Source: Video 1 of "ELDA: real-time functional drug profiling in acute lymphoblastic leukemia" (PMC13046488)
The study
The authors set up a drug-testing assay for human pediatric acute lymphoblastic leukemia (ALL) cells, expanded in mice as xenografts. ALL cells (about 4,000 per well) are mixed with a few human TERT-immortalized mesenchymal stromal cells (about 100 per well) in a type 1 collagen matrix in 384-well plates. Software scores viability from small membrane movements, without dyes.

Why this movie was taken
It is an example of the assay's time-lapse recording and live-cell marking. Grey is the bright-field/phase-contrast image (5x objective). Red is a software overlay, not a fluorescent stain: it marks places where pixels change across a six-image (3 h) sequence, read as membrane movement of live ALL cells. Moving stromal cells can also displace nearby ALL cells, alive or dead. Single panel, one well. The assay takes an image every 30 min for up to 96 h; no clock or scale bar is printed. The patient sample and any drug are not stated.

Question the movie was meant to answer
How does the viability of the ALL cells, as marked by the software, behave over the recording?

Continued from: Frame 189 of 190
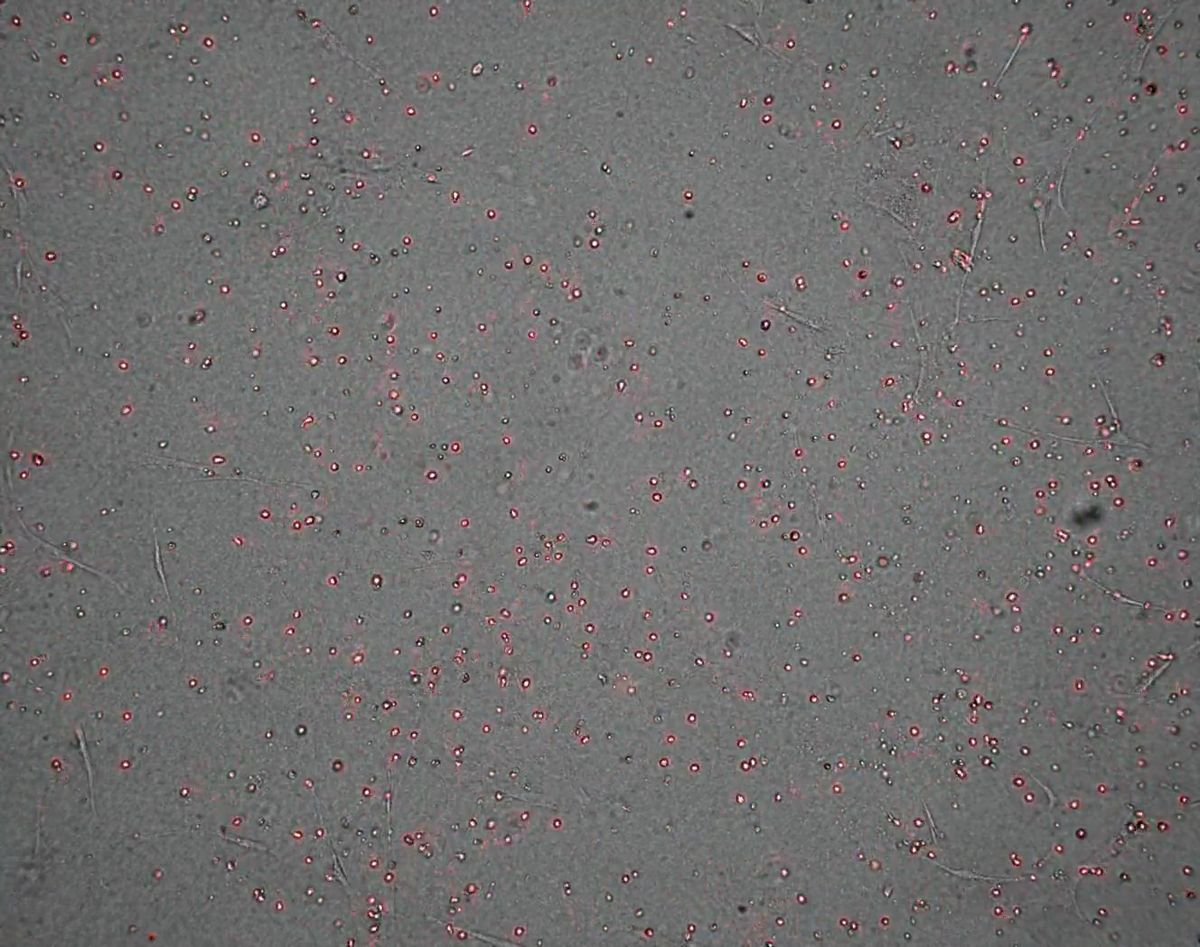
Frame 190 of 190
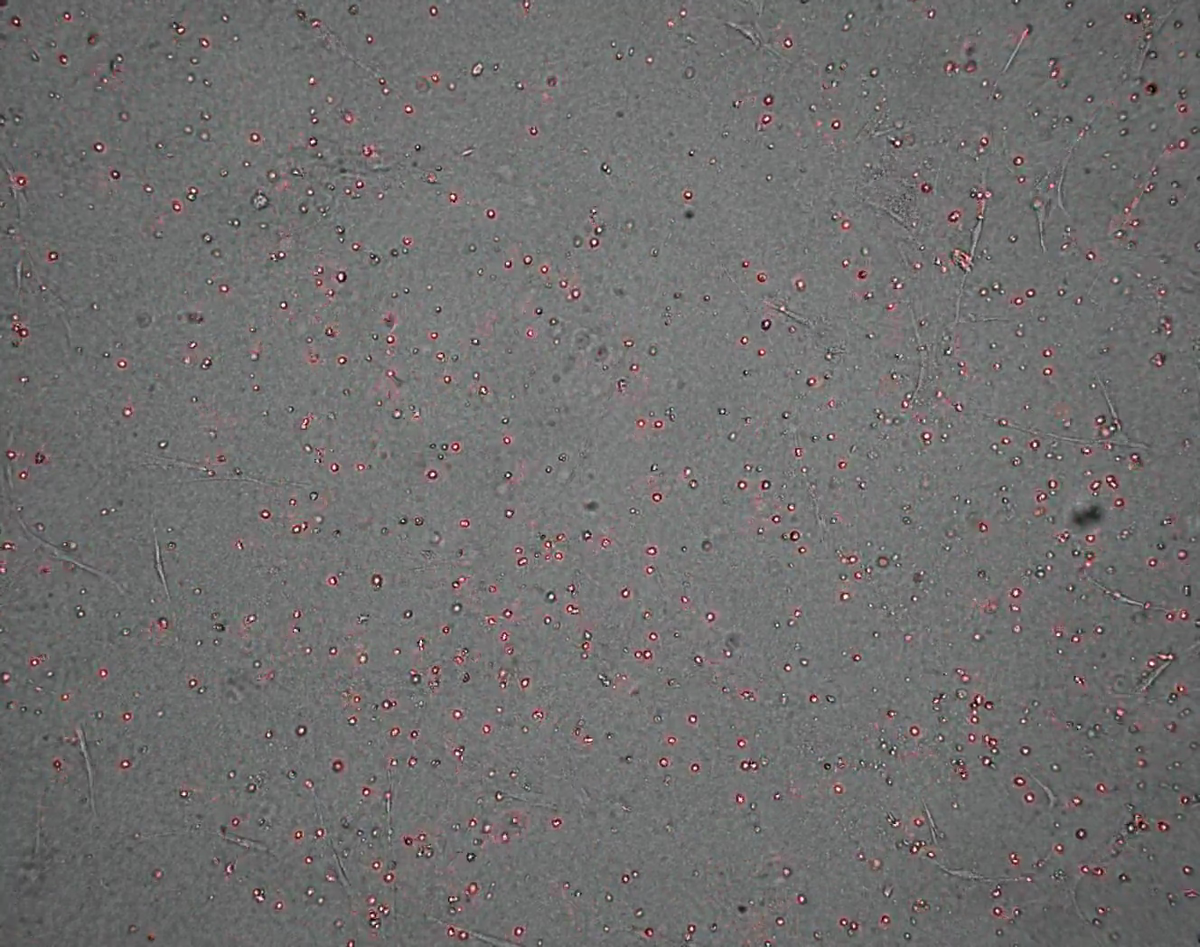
About half of the leukemia cells in view still carry the movement mark at the end, about 94.5 h if frames are 30 min apart. In this last step, most blasts keep their positions, while some left of and below the centre shift by about a cell width and one close pair draws tighter. Roughly one marked body in ten loses its mark at once. Such a sudden change is too fast and widespread to read as death; the opening frame was also less marked than those after it, so the mark may simply be less complete at either end of the recording. The stromal cells barely change.

Because the mark pools about 3 h of images, a blast that has just moved can leave a faint mark behind, so empty marked patches are probably recent tracks rather than extra cells.

Over the whole movie, the marked share slips gradually from about 85% to somewhat over half, without a collapse and without visible blast expansion. That fits sustained cortical actin activity in many cells alongside slow, scattered loss, but with no stroma-free well and the treatment unstated, neither stromal rescue nor drug resistance can be concluded.

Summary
Leukemia blasts stay alive in this collagen co-culture by powering their cortical actin, and the movement mark detects the resulting membrane activity. About 85% of detected round bodies carry the mark through the first 20 h, about 76% at 37-43 h, 70% by 63 h and 58% over the last few hours before the final frame. The fall is slow and steady from about 20-25 h, with no sudden collapse. It does not rest on the mark alone: the fraction of bodies that stay still for 3 h also rises, from about 30% to 53%. Unmarked bodies mostly hold their places while marked ones wander.

Stromal cells stay motile throughout and also multiply. They probably crawl by actin protrusion and actomyosin pulling on collagen: one on the right flank contracts and re-spreads by about 20 h, and the left-edge cell pauses near 63 h, then extends again. Three stromal cells round up, split in two and re-spread: one in the lower-right cluster (28-30 h), one at the right edge (about 50-54 h) and one near the upper edge (about 55-61 h). Blasts gather beside stroma but often disperse while still marked, so these contacts are loose. Stroma protects ALL cells from chemotherapy in other work, partly through CXCR4 (PMC4253409); this movie does not test that. Times assume 30 min per frame.

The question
Answered in outline. A majority of the blasts stay marked until nearly the end, which fits the study's description of this well as one where ALL cells remain viable throughout, but viability is not constant. Marked bodies fall from about 640 to about 340, while all detected bodies fall from about 760 to 590. Some loss could therefore be cells shrinking or leaving focus. In the study's companion well showing progressive loss, the marked share falls from about 69% to 31% by 44-49 h and to about 24% later, so this well declines far less. I saw no traceable blast division or blast expansion; the divisions seen are stromal. The final frame drops to 51%, but the first frame is also under-marked, so the ends may not be comparable. Quiet or out-of-focus cells can lack a mark, and stromal movement can add one. With treatment unstated and no stroma-free well, the cause of the slow loss is unknown.

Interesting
1. Blasts lose activity one by one rather than together, in every part of the well but most toward the upper and right sides. Unmarked bodies are typically smaller than marked ones, at the start as well as the end. This could mean asynchronous apoptosis with shrinkage, unequal fitness among leukemia clones, or local differences in the gel. I am confident in the pattern but not in the cause. Track single cells with a caspase-3/7 reporter and an annexin V stain, comparing treated and untreated wells.

2. Two rough bodies, one at upper left and one on the upper right flank, hold their places for 94 h while their mark comes and goes. They could be anchored live cells, or dead remnants nudged by neighbours and so falsely scored. Their persistence is clear, their identity uncertain. A membrane-integrity dye and a stromal label would separate these options.

3. Stromal cells retract, re-spread and divide among the blasts, and blasts tighten and scatter around them, as during the division in the lower-right cluster. Stroma may carry blasts by changing shape and pulling on collagen, or blasts may adhere and crawl. Stromal growth could also change the support each blast receives over four days. I am sure of the divisions and the association, unsure of the mechanism. Label stromal nuclei, add collagen-bound beads, then block CXCR4, integrins or stromal myosin.

